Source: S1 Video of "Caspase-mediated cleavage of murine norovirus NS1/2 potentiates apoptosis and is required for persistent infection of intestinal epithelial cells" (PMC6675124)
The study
The authors compare murine norovirus strains, including CW3 (non-persistent in mice), CR6 (persistent) and a CR6 mutant lacking the caspase cut sites in the viral protein NS1/2, and examine how infected cells and cell layers respond.

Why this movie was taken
It is the CW3 member of a set of live-imaging movies; the others show CR6, the CR6 mutant, mock infection and staurosporine, a drug used as the positive control for cell death. The cells are M2C-CD300lf, a mouse colonic epithelial line given the virus receptor CD300lf, infected as a confluent monolayer (MOI 1 in the caption; the methods say 0.5). Single panel: IncuCyte phase contrast, 10x objective, with Annexin V in green (exposed phosphatidylserine, an apoptosis marker) and Cytotox in red (dye entering cells with permeable membranes). Images every 30 min; the printed clock runs from day 0, 0:00 to day 2, 16:00. Scale bar 300 µm.

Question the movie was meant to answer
After addition of CW3, do monolayer coverage and the green and red signals change over time, and if so when and where?

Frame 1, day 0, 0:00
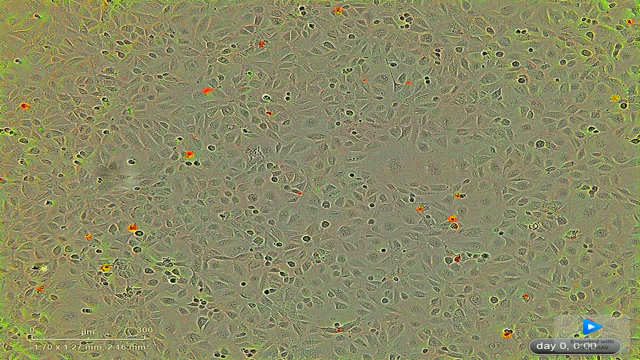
The colonic epithelial cells form a nearly continuous sheet, flattened and closely packed, with polygonal to spindle-shaped outlines and visible nuclei, so most are well spread and attached. They carry CD300lf, the receptor that lets murine norovirus enter; the viral RNA is then translated and copied in the cytoplasm.

Healthy cells keep phosphatidylserine on the inner face of the plasma membrane. In apoptosis, caspases disable the flippases that hold it there and activate scramblases, so Annexin V can bind outside while the membrane still excludes Cytotox. If no phagocyte clears the cell, its membrane later fails and Cytotox enters. A cell that ruptures directly can take both labels, so their order matters more than their overlap. Caspases also cut NS1/2, linking the death machinery to viral protein processing. The movie tests whether CW3 pushes these cells into death and breaks up the sheet.

For now, death is sparse: roughly twenty scattered cells or fragments are Cytotox-positive, some also Annexin V-positive. This is probably baseline loss from culture and handling, as the clock has only started. The many rounded cells, some paired, mostly lack both labels and could be dividing, loosely attached or early dying. The diffuse Annexin V-channel haze at the field margins is probably background.

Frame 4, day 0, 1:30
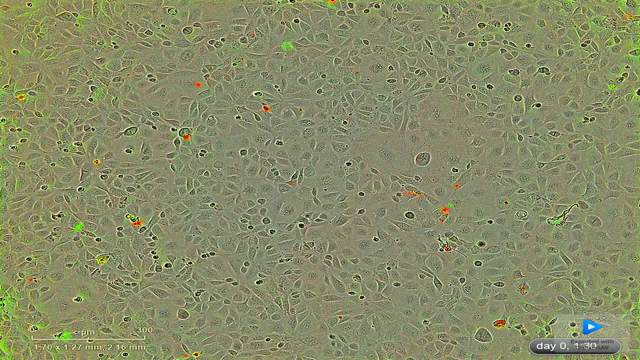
The infected sheet stays intact, and death remains at the scattered baseline level. The cells are still spread and in contact, with roughly the same number of Cytotox-positive bodies. In other work norovirus needs several hours to build up replication, so at 1:30 any virus inside is probably still entering or starting translation. These deaths therefore more likely reflect culture stress than CW3, and the mock-infected sheet at the same hour also carries scattered Cytotox-positive bodies.

A few bodies now bind Annexin V strongly without obvious Cytotox. One in the upper part of the sheet was absent at 1:00 and lies over cells that stay flat and spread, with no rounded cell beneath it, so it is probably drifting debris that exposes phosphatidylserine rather than a cell entering apoptosis. Another, on the left, occupies the site of a body that carried both labels at the start and lost its Cytotox by 1:00, so it is probably an older corpse losing nucleic acid and dye while Annexin V accumulates. An Annexin V-only snapshot is thus not proof of a new death.

Several large cells have rounded up without either label, probably for mitosis, while the sheet around them remains closed.

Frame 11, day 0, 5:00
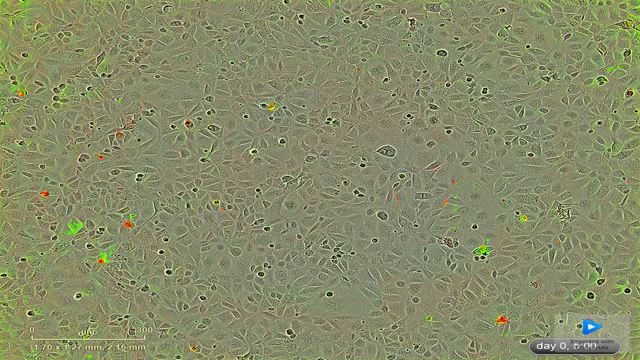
The epithelium is still renewing itself, with no sign yet of a virus-driven wave of death. The sheet stays closed, and labelled bodies remain about as few and scattered as before. The large cell that had rounded up right of centre gives way by 3:00 to a cluster of smaller cells that flatten again, one still holding a small Cytotox-positive particle seen at the edge of the parent cell, probably stuck or engulfed debris. By 5:00 a second large cell rounds up beside this site, and nearby another holds a bar-like plate typical of mitosis. This supports division for at least some of the rounded cells.

A few new deaths appear. A dark, rounded cell at lower right shows at most a trace of Cytotox at 1:30 and carries both markers by 2:00, too quickly to order them with confidence; by 5:00 Annexin V dominates. On the left, Annexin V spreads around older corpses, probably as membrane remnants smear over neighbours, so its area can grow without new deaths.

The upper Annexin V body had vanished by 2:00 without becoming Cytotox-positive, as expected for drifting debris. CW3 may already be replicating, but nothing here reports it.

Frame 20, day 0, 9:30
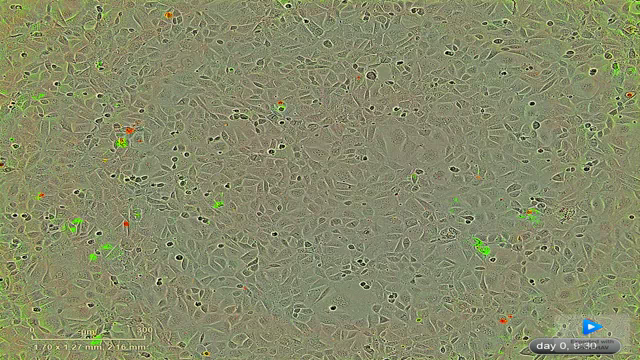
The epithelial sheet is still closed at 9:30, and old corpses are losing Cytotox faster than new deaths add it: the Cytotox-positive area falls by over 40% between 5:00 and 9:30. In the lower left, a body carrying both markers at 5:00 has lost Cytotox by 9:00 and keeps only Annexin V. This fits DNA breakdown or loss from a membrane remnant that still displays phosphatidylserine. The mock-infected sheet loses Cytotox over the same hours, so this looks like clearance of the deaths present at the start, not an effect of CW3.

New deaths are few. On the left, two adjacent, faintly Cytotox-positive cells brighten by 6:00. One stays mostly Cytotox-positive; in the other, Annexin V becomes prominent as Cytotox fades. Annexin V can reach the inner leaflet through a leaky membrane, so this order does not show that apoptosis came first. Another Cytotox-positive body appears near the upper edge by 7:00.

The large cell rounded at 5:00 right of centre is gone by 7:00 with no label at its site, consistent with division and respreading. In other work, norovirus RNA replication is usually well under way by this time, so infected cells are probably making virus before death becomes visible, though nothing here reports infection.

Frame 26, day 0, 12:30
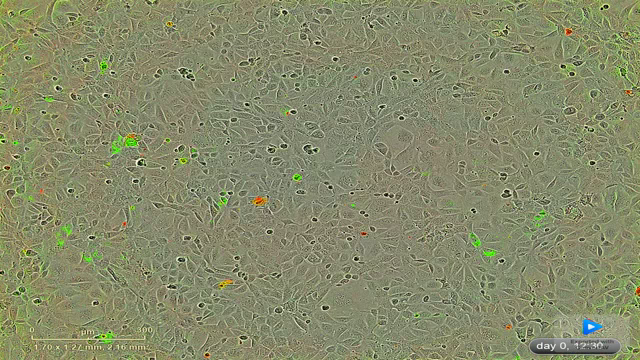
Cell death now seems to be picking up slightly, although the epithelial sheet remains closed. Two bodies become Cytotox-positive by 11:00 in the previously quiet lower middle of the sheet. One gains Annexin V by 12:30, while the other stays mostly Cytotox-positive. Near the centre, a cell still spread at 11:30 is blebbed and faintly Cytotox-positive at 12:00 and strongly positive at 12:30 with some Annexin V, so it leaks within about an hour of losing its shape. Others appear near the upper right and at the right edge.

Two rounded bodies take Annexin V first, by 12:00. The one nearer the centre still lacks obvious Cytotox at 12:30, so phosphatidylserine is probably exposed while its membrane holds; the one left of it already looks mixed. Both orders occur, and 30 min sampling can hide a brief Annexin V-only stage.

On the left, Annexin V spreads around the older adjacent corpses as Cytotox fades, again adding area without new deaths. In other work, norovirus-infected macrophages become blebbed and apoptotic by about 12 h [PMC2753316], so these could be the first CW3 deaths. The mock-infected sheet shows a similar small rise in Cytotox over the same hours, however, so turnover explains them equally well.

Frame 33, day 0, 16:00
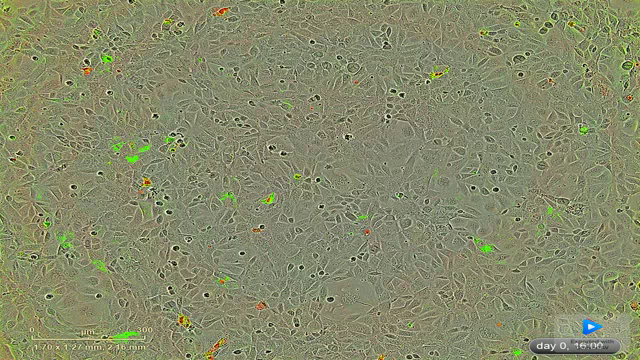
Death is now gaining on the earlier trickle, but as scattered single cells within a sheet that is still closed. At least six new Cytotox-positive bodies, several also binding Annexin V, appear between 13:30 and 16:00, along the upper and lower edges, at upper right and on the left.

One cell at lower left shows the sequence best: it becomes lumpy and blebbed by 13:00 without label, takes up faint Cytotox by 13:30, and carries both markers strongly by 14:00. Cortical contraction probably precedes membrane failure, with any Annexin V-only stage too brief to catch. That fits rapid apoptosis followed by lysis, but a directly lytic death could look similar.

Cytotox fades while Annexin V persists on the central cell that was strongly Cytotox-positive at 12:30, and the older left-hand corpses break into separate Annexin V patches.

The dispersed sites fit cells infected independently at the start, but also turnover. Since 9:30 Cytotox has risen by about 40% both here and in the mock-infected sheet, so these deaths do not yet exceed the background of culture and cannot be assigned to CW3.

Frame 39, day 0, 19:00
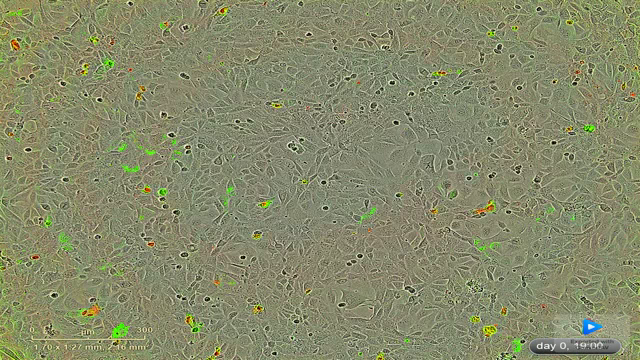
Cell death is accelerating and now departs from the mock-infected sheet: the Cytotox-positive area rises by about two thirds between 16:00 and 19:00, while it stays nearly flat without virus. This is the first sign of death attributable to CW3. The new deaths are still mostly isolated cells between attached neighbours, with no broad loss of cover.

Two patterns separate. On the left, a rounded cell beside an older corpse takes up Annexin V from about 17:00 and brightens until 19:00 without obvious Cytotox. At lower right, a large blebbed cell shows Annexin V by 18:00 and gains Cytotox by 18:30. Both fit apoptosis, the second going on to membrane failure.

Other cells leak early. At lower left, a broad cell still flat at 17:30 is faintly Cytotox-positive at 18:00 with two condensed nuclei, and Annexin V joins at 18:30. It leaks without visible rounding or blebbing first, which fits lytic death, though 30 min sampling could hide a brief apoptotic stage. Two dark, rounded cells nearby stay mainly Cytotox-positive.

Near the centre, a large unlabelled cell rounds up by 16:30 and becomes a cluster, probably by dividing, so some renewal continues.

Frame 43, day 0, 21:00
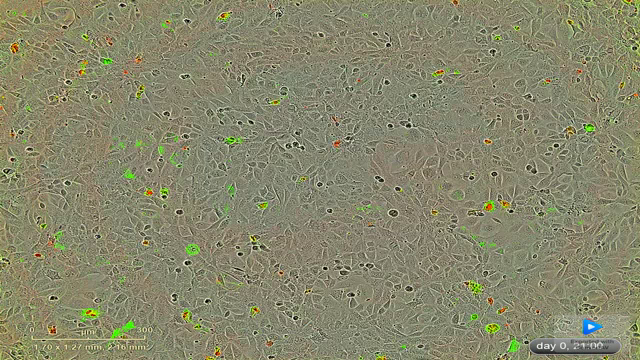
Single cells are still entering death within a closed sheet, and this interval gives the clearest evidence yet that phosphatidylserine can be exposed well before the membrane leaks. The left-hand cell that bound Annexin V from about 17:00 shows its first Cytotox at 20:00 and clear Cytotox at 21:00, so its membrane held for about three hours. A rounded cell left of centre binds Annexin V all round its edge by 20:00 and shows no obvious Cytotox at 21:00. At lower right, a cell already blebbed at 19:00 gains Annexin V by 20:00 and more by 21:00. Caspase-driven contraction probably precedes lipid exposure there, as in apoptosis.

Other cells show Cytotox first: one near the centre is faintly positive at 19:30 and compact by 21:00, and another, right of centre, is positive by 20:00, both with little Annexin V. These remain compatible with lysis or late apoptosis.

New deaths arise in separate places, and older corpses lose Cytotox, so neither total signal nor coverage yet shows a collapse. The mock-infected sheet holds nearly as much Annexin V-only label at this hour but about a quarter of the Cytotox. Leaky cells are therefore the sign of CW3, while some Annexin V-only cells are probably ordinary turnover.

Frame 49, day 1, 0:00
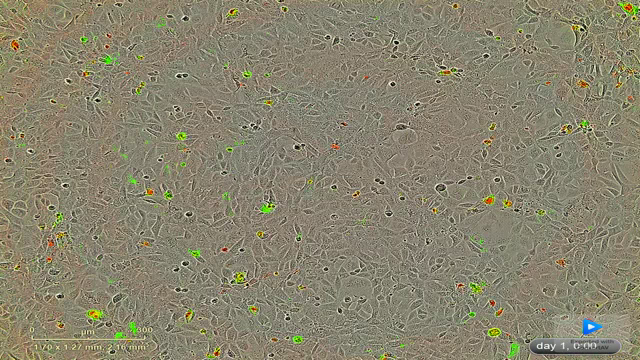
Cell death keeps recruiting new single cells, about ten over these three hours, and the sheet still holds. At far left, cells next to an older corpse break into blebs by 22:30 with little label, bind Annexin V from about 23:00 and carry both markers by 0:00. Contraction, lipid exposure and then leakage fit apoptosis ending in membrane failure.

The Annexin V-ringed cell left of centre keeps its shape until 22:30, then collapses into a small body by 23:00, with at most a trace of Cytotox. It has exposed phosphatidylserine for about four hours, so its membrane probably remains largely sealed, or too little DNA is left to stain. Near it, a compact cell turns Cytotox-positive by 22:30 and gains no obvious Annexin V, so the leak-first pattern also persists.

Large, smooth areas right of centre look more like very flattened cells than gaps; neighbours may be spreading to cover losses. The Cytotox-positive area is now about six times that of the mock-infected sheet, against two at the start, and still rising here while flat there, so ageing of the culture cannot account for most of the leaky deaths and CW3 is the likely cause.

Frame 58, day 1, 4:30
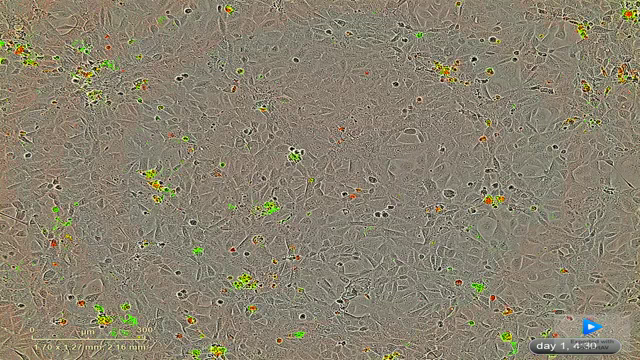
Death is changing from scattered single cells to small clusters, and several new deaths arise beside older corpses. Left of centre, cells around a Cytotox-positive corpse pull in and darken by 1:30, bleb between 2:00 and 3:00, and carry both markers by 4:00. At upper left a larger group blebs largely unlabelled by 3:00, then becomes labelled by 4:30. Contraction thus precedes detectable labelling by one to two hours, consistent with caspases dismantling the cytoskeleton before the membrane fails.

Near the centre, a rounded pair breaks into blebs with Annexin V but no obvious Cytotox at 4:30, again fitting apoptosis. At lower left, a dark cell turns Cytotox-positive by 1:30 with little Annexin V, so the leak-first pattern continues.

The clustering would fit CW3 released from the first dying cells infecting neighbours, since this dose should leave many cells initially uninfected. Toxic contents or local stress could also do it. Disruption is local; most of the sheet remains attached.

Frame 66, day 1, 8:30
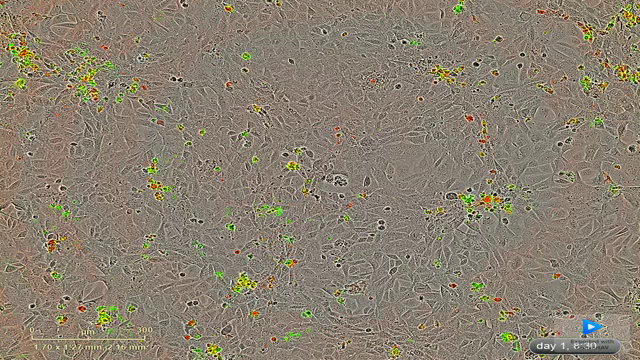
Death is now spreading mainly by enlarging existing foci. The upper-left groups gain more doubly labelled bodies. Right of centre, the small Cytotox-positive group recruits neighbours: adjacent cells darken and bleb by 6:00, take up the first label by 6:30 to 7:00, and several carry Annexin V, Cytotox or both by 8:00. A line of labelled bodies also forms above it. This strengthens the case for local spread, probably CW3 passing from dying cells to neighbours, though toxic contents remain possible.

The blebbed pair near the centre confirms one sequence: Annexin V is present at 4:30 and brightens at 5:00, and Cytotox joins it by 5:30, so phosphatidylserine exposure precedes leakage by roughly an hour, as in apoptosis ending in membrane failure. By contrast, the Annexin V-ringed cell left of centre, labelled since 20:00 on day 0, disperses into faint patches by 6:00 having shown no more than a trace of Cytotox in ten hours, perhaps as sealed fragments.

Other cells, including a large one just right of centre, are blebbed but unlabelled at 8:30 and are probably next to die. Between foci, the sheet remains attached, so loss of coverage is still local.

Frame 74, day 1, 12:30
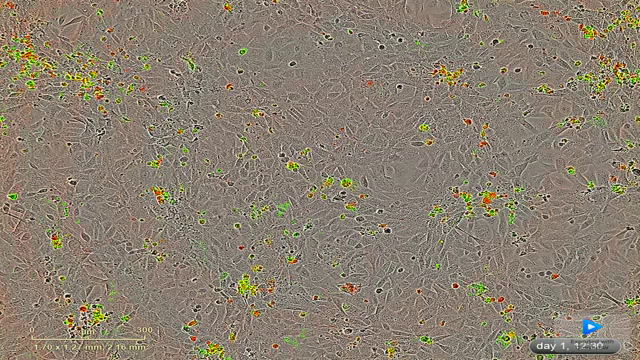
Death is moving from compact foci into broader stretches of the sheet, and contraction is running ahead of both labels. Left of centre, cells between the upper-left foci and the older corpses below begin to bleb by about 10:00. By 12:30 they form a band of dark, lumpy, mostly unlabelled cells, so the marker signals currently understate the damage. So many neighbours entering this stage within a few hours fits a second round of CW3 infection, though shared toxic stress remains possible.

The large blebbed cell just right of centre, flagged at 8:30, has died as expected: it binds Annexin V by 10:00, and its site holds bodies with both markers by 12:00, fitting apoptosis and then leakage. A blebbed cell below it instead becomes mainly Cytotox-positive, so blebbing can also precede a leak-dominant death.

The upper-right and lower-left foci also enlarge. Spread cells still cover much of the area between foci, but local cohesion is weakening.

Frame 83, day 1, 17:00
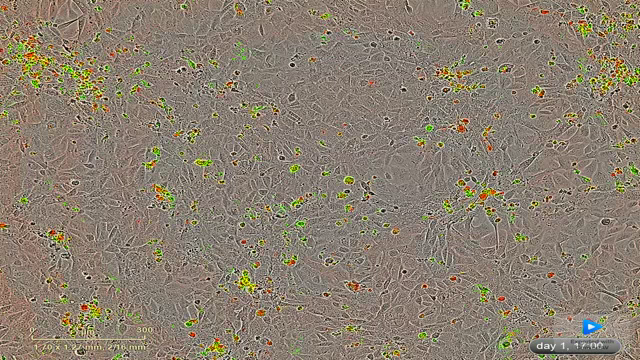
The sheet keeps losing cells, but it does not collapse: new deaths are partly offset by older corpses fading, and attached cells still cover most of the area between foci. In the left-of-centre band, new labelled bodies appear, including an Annexin V-ringed cell by 15:30, but no dense labelled focus forms. Contraction there has led to less labelled death than elsewhere; some blebbed remnants may have dispersed or detached without labelling strongly.

Right of centre, two close neighbours die differently. One blebs unlabelled at 14:00 and carries both markers by 15:00. The other blebs at 15:00, leaks faintly by 15:30 and is strongly Cytotox-positive by 16:00, with little Annexin V. Blebbing thus leads to either pattern within about an hour, perhaps reflecting how fast the membrane fails.

Below the nearby large focus, narrow, elongated cells radiate from the dead group and border smooth areas in which faint nuclei can be seen, so very flattened cells still cover at least part of this space. Tension pulling on the dying group probably draws its attached neighbours into these narrow shapes. Local CW3 spread remains plausible.

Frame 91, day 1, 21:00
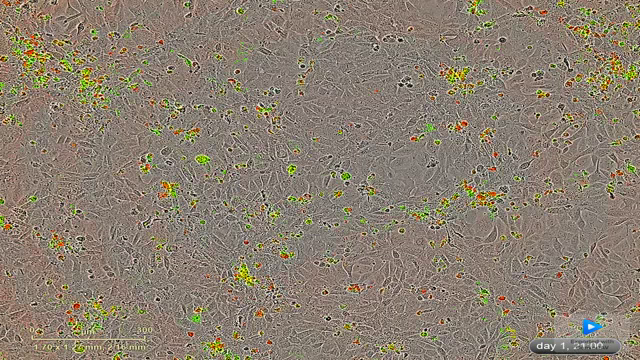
Death is now joining foci together, as a strip of cells dies between the large right-of-centre focus and the middle of the sheet. At 17:00 these cells are mostly elongated and attached. By 17:30 several are dark and blebbed, still largely unlabelled, and by 19:00 the strip carries Annexin V and Cytotox, which persist at 21:00. Contraction leads labelling by about 1.5 hours, as before. Near-synchronous death beside an older focus fits neighbours infected by CW3 at about the same time, though shared toxic or mechanical stress remains possible.

The focus above also becomes denser with doubly labelled bodies. In contrast, the large cell near the centre that blebbed and died that morning loses most of its Cytotox by 19:30, after carrying both markers for about seven hours, while its Annexin V persists. Its DNA has probably degraded or leaked away, so a corpse that has already ruptured can come to look like an intact Annexin V-only cell.

The elongated cells radiating below the large focus lose that arrangement, probably releasing tension. New blebbed, unlabelled cells elsewhere suggest more deaths ahead, but spread cells still cover most of the field.

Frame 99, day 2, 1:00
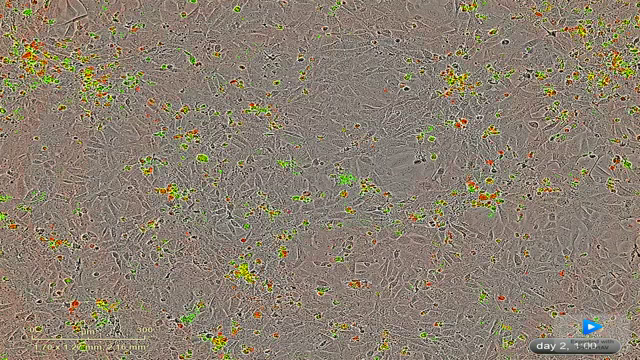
Death continues at a steadier pace, as new losses are partly balanced by corpses that disperse or stop staining. In the lower left, a dark, contracted cell stays unlabelled until 22:30, takes up Cytotox at 23:00 and gains Annexin V by 23:30, keeping both through 1:00. Contraction lasted at least 1.5 hours, and the membrane then leaked before or together with clear Annexin V binding.

Other corpses spread out. The Annexin V-bright body near the centre, which had carried both markers before losing its Cytotox in the evening, keeps its shape until about 23:30, then becomes a patch of specks by 1:00. A compact Annexin V body at far left does the same from about 0:30. These are probably fragments or membrane remnants, perhaps stuck to or engulfed by neighbours, so their wider Annexin V area need not mean more deaths.

The strip that died by 19:00 is now more sparsely labelled, and elongated attached cells lie along it, perhaps spreading into lost space. CW3 damage thus remains patchy, with most of the sheet still covered.

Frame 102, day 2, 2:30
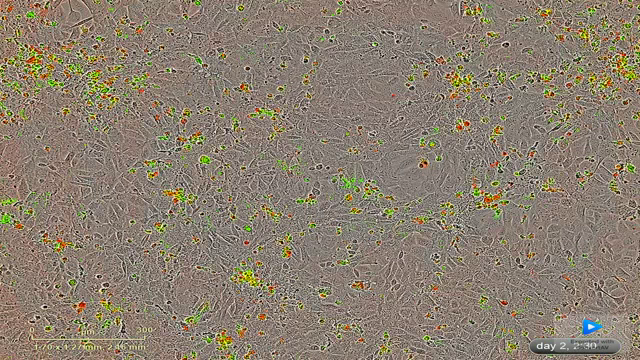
Death and renewal continue side by side, with no sudden loss of cover. Right of centre, at the edge of the smooth area, a dark, contracted cell is unlabelled at 1:00, blebs by 1:30, takes up faint Cytotox by 2:00 and is clearly positive at 2:30, with little Annexin V. Its membrane thus fails within about an hour of obvious blebbing, another leak-dominant death that could be lysis or rapid apoptosis with weak Annexin V binding.

Farther right, a rounded, unlabelled cell is replaced by two adjacent bodies at 1:30, which flatten by 2:00 and stay unlabelled. This looks like division and respreading, so some cells still cycle near the foci, either uninfected or not yet disabled by CW3. Such renewal probably helps preserve coverage.

Annexin V strengthens at the far-left edge by 2:30, while the central patch of specks persists without clear Cytotox, supporting long-lived apoptotic remnants. The established foci otherwise change little.

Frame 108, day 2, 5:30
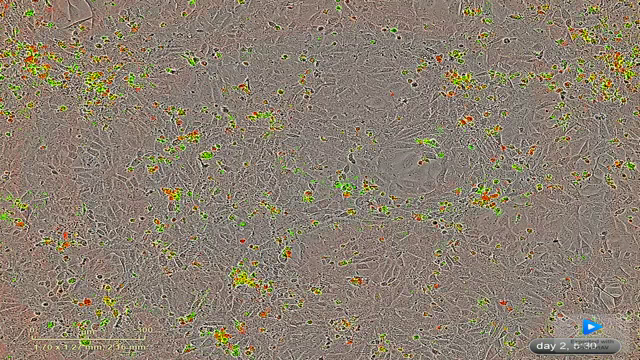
Death continues as small local events, with apoptotic order visible again, while attached cells still cover most of the area between foci. Just above the large right-of-centre focus, dark, blebbed cells are mostly unlabelled at 2:30, bind Annexin V by 3:30 and take up Cytotox by 4:00, most of which is gone again at 5:30. They have probably exposed phosphatidylserine only shortly before the membrane failed, and their DNA stains for little more than an hour. Near the centre, a dark, lumpy cell with little label gains Annexin V by about 4:00 and carries both markers by 5:30, fitting apoptosis followed by leakage.

The leak-dominant cell at the edge of the smooth area loses most of its Cytotox by 5:30, leaving a small remnant with some Annexin V. Its DNA has probably degraded or dispersed, so Cytotox at any one time undercounts accumulated deaths.

New deaths beside older foci remain compatible with local CW3 spread, but the established foci barely grow, so no fresh large wave is evident.

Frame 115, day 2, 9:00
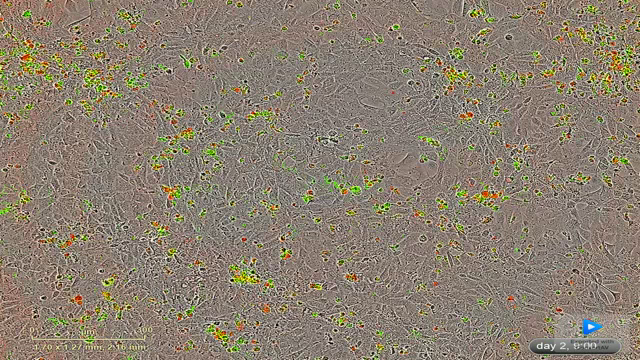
Death is still progressing cell by cell, but older corpses now lose stain faster than new ones gain it, so the Cytotox-positive area falls by about a tenth after 5:30 while Annexin V holds. Above the centre, a small group of cells is dark and lumpy by about 8:00 and more strongly blebbed at 9:00, still with little or no label. They are probably in the contraction stage that came before labelling elsewhere. In the lower left, cells between foci also look more granular, but the mock-infected sheet becomes just as granular on its left side by this time, so this may be crowding and ageing of the culture rather than CW3.

Beside the smooth area, a compact Annexin V body that carried some Cytotox early on day 2 holds its shape until about 6:30, then spreads into faint specks from 7:00, another corpse breaking up. The upper-left focus loses some Cytotox but keeps Annexin V, consistent with DNA loss from accumulated corpses.

Broad, thin cells with visible nuclei are clear within the smooth area, so flattened cells cover at least part of it. Spreading survivors probably help preserve coverage despite patchy death.

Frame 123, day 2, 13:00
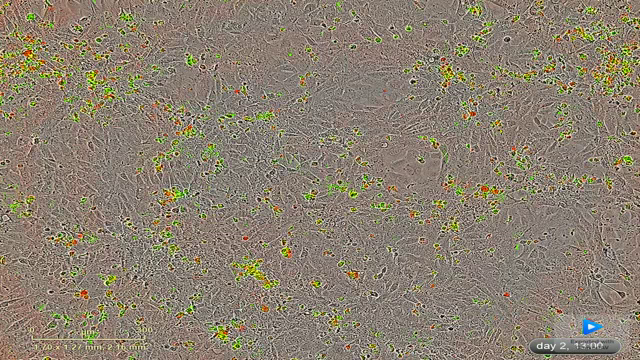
Old corpses keep losing stain, and little new death replaces it: the Cytotox-positive area falls by about another tenth over these four hours while Annexin V stays level. Right of the large right-of-centre focus, a ragged line of labelled bodies that was already there early on day 2 persists toward the right edge. A cell at its far end rounds up and darkens by 11:00 with little label, so the line is extended by single cells and no new general wave starts. Death at the end of an existing line again fits CW3 passing locally, though toxic or mechanical stress could do the same.

The blebbed group above the centre becomes a loose cluster of granular bodies with only slight labelling after four hours. Contraction there does not lead quickly to strong staining, so the markers can miss damage as well as lag behind it.

Left of centre, diffuse Annexin V appears around corpses by 10:30, probably membrane remnants, while the long-lived central patch fades, perhaps through clearance or dispersal. Flattened cells still cover most of the area between foci.

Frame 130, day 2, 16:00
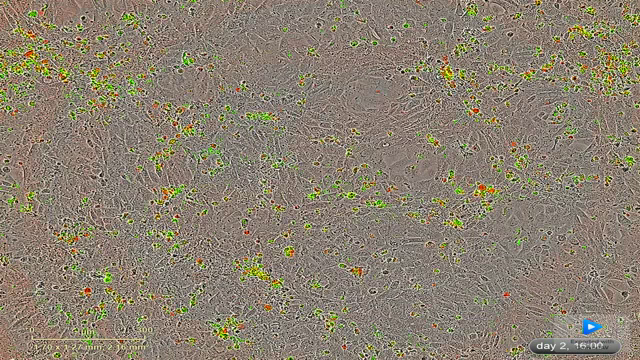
Cells are still dying locally as the movie ends. Left of centre, an Annexin V-poor patch of attached cells and debris becomes lumpy and binds more Annexin V by 14:00, with a little Cytotox by 16:00. Just below, spread cells give way to a column of granular, mostly unlabelled bodies by about 15:30, so contraction again runs ahead of staining. Nearby, a cell beside an older Cytotox-positive corpse is dark and rounded by 15:00, with only slight Annexin V at 16:00. Broad, flattened cells persist around the smooth areas.

Overall, baseline death faded, scattered single deaths outran the mock-infected sheet from about 17 to 19 h, and foci enlarged during day 1 and spread unevenly on day 2. Cytotox peaked near day 2, 5:30 and then fell by about a fifth as corpses lost their DNA, while Annexin V stayed high. Coverage was lost in patches, without general collapse. Mock cells kept Cytotox at or below its starting level to day 2, 12:00, yet gained about as much Annexin V-only label. Leaky death is therefore the effect of CW3, probably from asynchronous infection with local spread, whether it begins as apoptosis or lysis.

